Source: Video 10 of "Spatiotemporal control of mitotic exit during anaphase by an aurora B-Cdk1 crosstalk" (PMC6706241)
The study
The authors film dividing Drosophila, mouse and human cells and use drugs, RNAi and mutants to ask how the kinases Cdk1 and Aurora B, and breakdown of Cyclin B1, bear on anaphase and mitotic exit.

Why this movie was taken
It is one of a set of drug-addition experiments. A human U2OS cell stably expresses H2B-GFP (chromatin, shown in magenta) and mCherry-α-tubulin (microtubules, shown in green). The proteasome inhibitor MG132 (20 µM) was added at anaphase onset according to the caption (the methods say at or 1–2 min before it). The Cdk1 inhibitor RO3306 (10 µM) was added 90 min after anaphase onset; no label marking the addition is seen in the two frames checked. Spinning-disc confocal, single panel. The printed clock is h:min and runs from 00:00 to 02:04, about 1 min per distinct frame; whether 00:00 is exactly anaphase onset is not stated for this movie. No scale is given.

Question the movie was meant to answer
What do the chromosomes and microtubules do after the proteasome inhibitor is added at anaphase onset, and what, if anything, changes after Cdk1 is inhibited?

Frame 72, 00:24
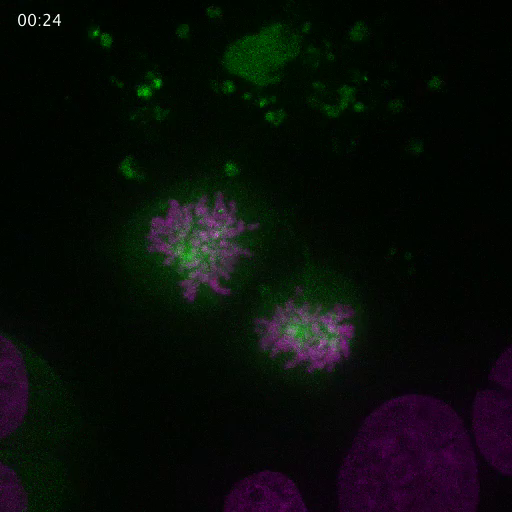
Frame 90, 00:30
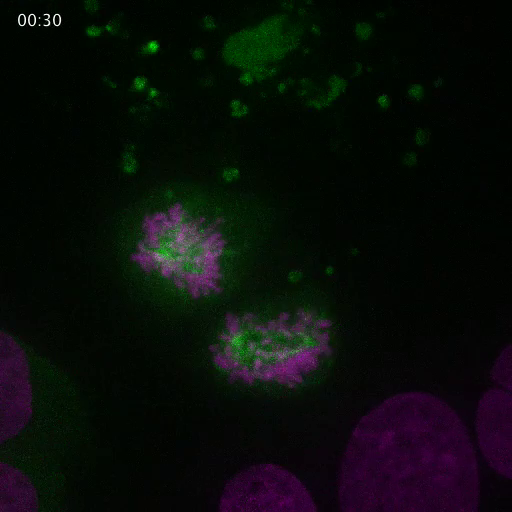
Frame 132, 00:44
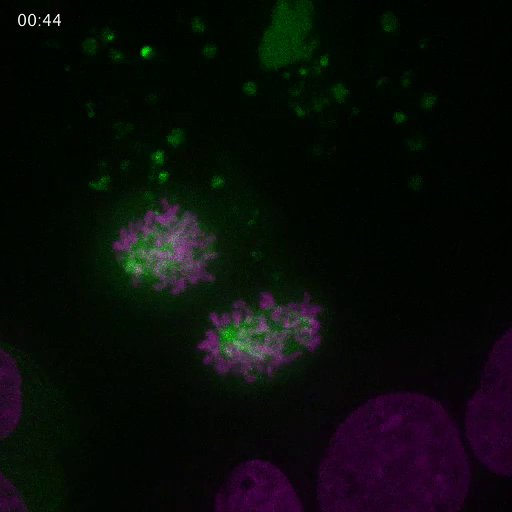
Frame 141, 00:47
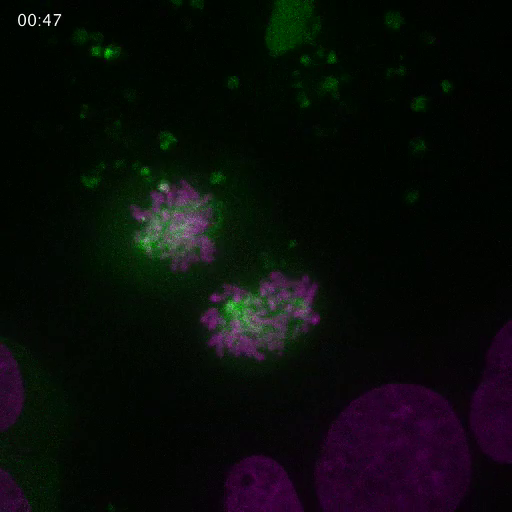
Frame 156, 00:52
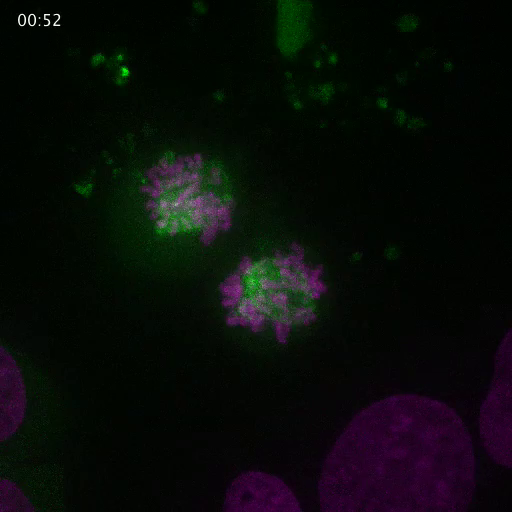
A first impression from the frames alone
A half-set of single chromatids rebuilds a bipolar, metaphase-like spindle after anaphase. Seen: the lower set's single tubulin focus becomes two from about 00:23, the foci lie at opposite ends of the set by 00:30, and by 01:25-01:36 chromosomes form a loose band with arms splaying from its edges between two tubulin masses, much like the original metaphase. Established: separase activity permits centriole disengagement, and sister-less chromatids cannot biorient normally. Inference: preserved Cdk1 turns the disengaged centrioles into two working poles. Merotelic attachment or chromokinesin pushing could then centre the chromatids, so cohesion would not be needed to make a plate, only perhaps to make it tight. The background mentions no new spindle in the daughters.

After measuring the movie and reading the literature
Separated chromosome halves rebuild two-poled spindles after anaphase
When protein destruction is blocked as a human cell starts to pull its chromosomes apart, each separated set can later build its own two-ended spindle and sometimes line up loosely again, which the source paper already states.

The causes proposed by the first reader cannot be tested in these movies: there is no centriole, kinetochore or cyclin marker in the U2OS cells and no untreated U2OS movie. What can be tested is whether a two-poled spindle is rebuilt and whether the chromosomes line up on it.

The spindle is real. After MG132 at anaphase onset the cell separates its chromosomes into two sets, each round one tubulin focus. In the lower set a second focus appears at about 00:23-00:25, and the two stand at opposite ends by 00:27-00:32, joined by curved bundles. The tubulin mass grows from about 50 to 94 px, then becomes a compact ellipse with two tips that persists through rotations. The upper set, which the reader overlooked, does the same by about 00:39-00:47. Both daughters of Video 6 also do it; Video 8, under Aurora B inhibition, does not convincingly. The count is 4 of 6 daughters, from three cells.

The plate is late, loose and not general. In the lower set chromatin lies along the spindle at frames 72-114 (0-8 degrees) and across it at frames 186-294 (72-89 degrees); the original metaphase gives 83-89 degrees. Video 6 upper repeats the change, from 1-14 degrees to 58-90 degrees. But this movie's upper set is only intermittently crosswise, and Video 6 lower swings between 5 and 84 degrees with near-round chromatin. A sustained band is thus seen in 2 of 4 daughters with a rebuilt spindle. The most elongated bands here come after the stated Cdk1-inhibitor time and should not be credited to the arrest alone.

The best explanation is return to a mitotic state because cyclin B is kept and Cdk1 stays active. That rests on the paper's Figures 3, 4 and 6. Centriole disengagement is a plausible source of the second pole, since separase is known to permit it, but an acentriolar pole is a live rival: Video 6 lower passes through three or four poles, and extra poles in the Drosophila movie lack the centrosomal Cyclin B1 dot. Whether chromatids are aligned by kinetochores or merely crowded to the rim is open.

The finding is in the source paper. The Figure 4 legend says that typically 'two new spindles assembled around individual chromatids that erratically attempted to establish new metaphase plates', and 'erratically' matches the measured angles. Related scattering of single chromatids is also published. Left over are the times of pole splitting and the axis change, from few daughters. Interest is low.

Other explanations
1) Tilted monopolar rosette: under 0.05. Two tips persist through rotations. 
2) Second pole acentriolar (fragmented pericentriolar material or self-organised fibres): about 0.4. For: unequal foci at first; Video 6 lower passes through 3-4 poles; in Drosophila Video 5 extra poles lack the Cyclin B1 dot of the two original centrosomes. Against: long-lived tips at both ends in U2OS; one centrosome dot looks double in Drosophila Video 9. 
3) Band is crowding or pushing to the rim of the spindle, not kinetochore alignment: about 0.45; not separable without kinetochores, and favoured by the unstable angles of Video 6 lower. 
4) Some sisters still paired because MG132 was added at or just before anaphase onset: about 0.1; the two masses look fully separate. 
5) Focus or contrast artefact: under 0.03.

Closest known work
Nearest: PMC6706241 (source, opened): same cells, same statement in the Fig 4 legend. Left over: pole-splitting times and the along-to-across axis change, in two daughters.
PMC3149067 (opened): non-degradable cyclin B or proteasome inhibition in metaphase gives single chromatids scattered on a rotating spindle with centriole separation; differs in partial cohesion loss inside one spindle, no rebuilt daughter spindles in the passages read.
PMC5474744 (opened): separase and APC/C drive centriole disengagement in mitotic delay; supports a possible pole origin, different setting.
PMC3969274 (opened): non-degradable cyclin B with Cdk1-resistant separase returns mouse cells to a prometaphase-like state; no half-set spindles in the passages read.
Potapova 2006, Wolf 2006, Parry and O'Farrell 2001, Vazquez-Novelle 2014: cited by the source, not opened.

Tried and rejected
Tilted rosette: rejected (two tips through several rotations). Duplicate or spliced frames: only regular threefold holding. Chromatin shape alone could not tell along-axis from crosswise, so tubulin and chromatin axes were compared and the same measure was run on Video 6 (in some frames it also picks up the neighbouring interphase nucleus, ignored). Effect confined to the lower set: rejected. Video 8 as a repeat: mostly one focus until about 01:44, two bright points at about 02:00 in one daughter; poor focus and Aurora B inhibition, so inconclusive and counted as 0 of 2. Stable plate in every daughter: rejected, since Video 6 lower is erratic. Seven literature searches returned no earlier report of rebuilt half-set spindles in human cells, other than the source; this is title-and-abstract matching only.

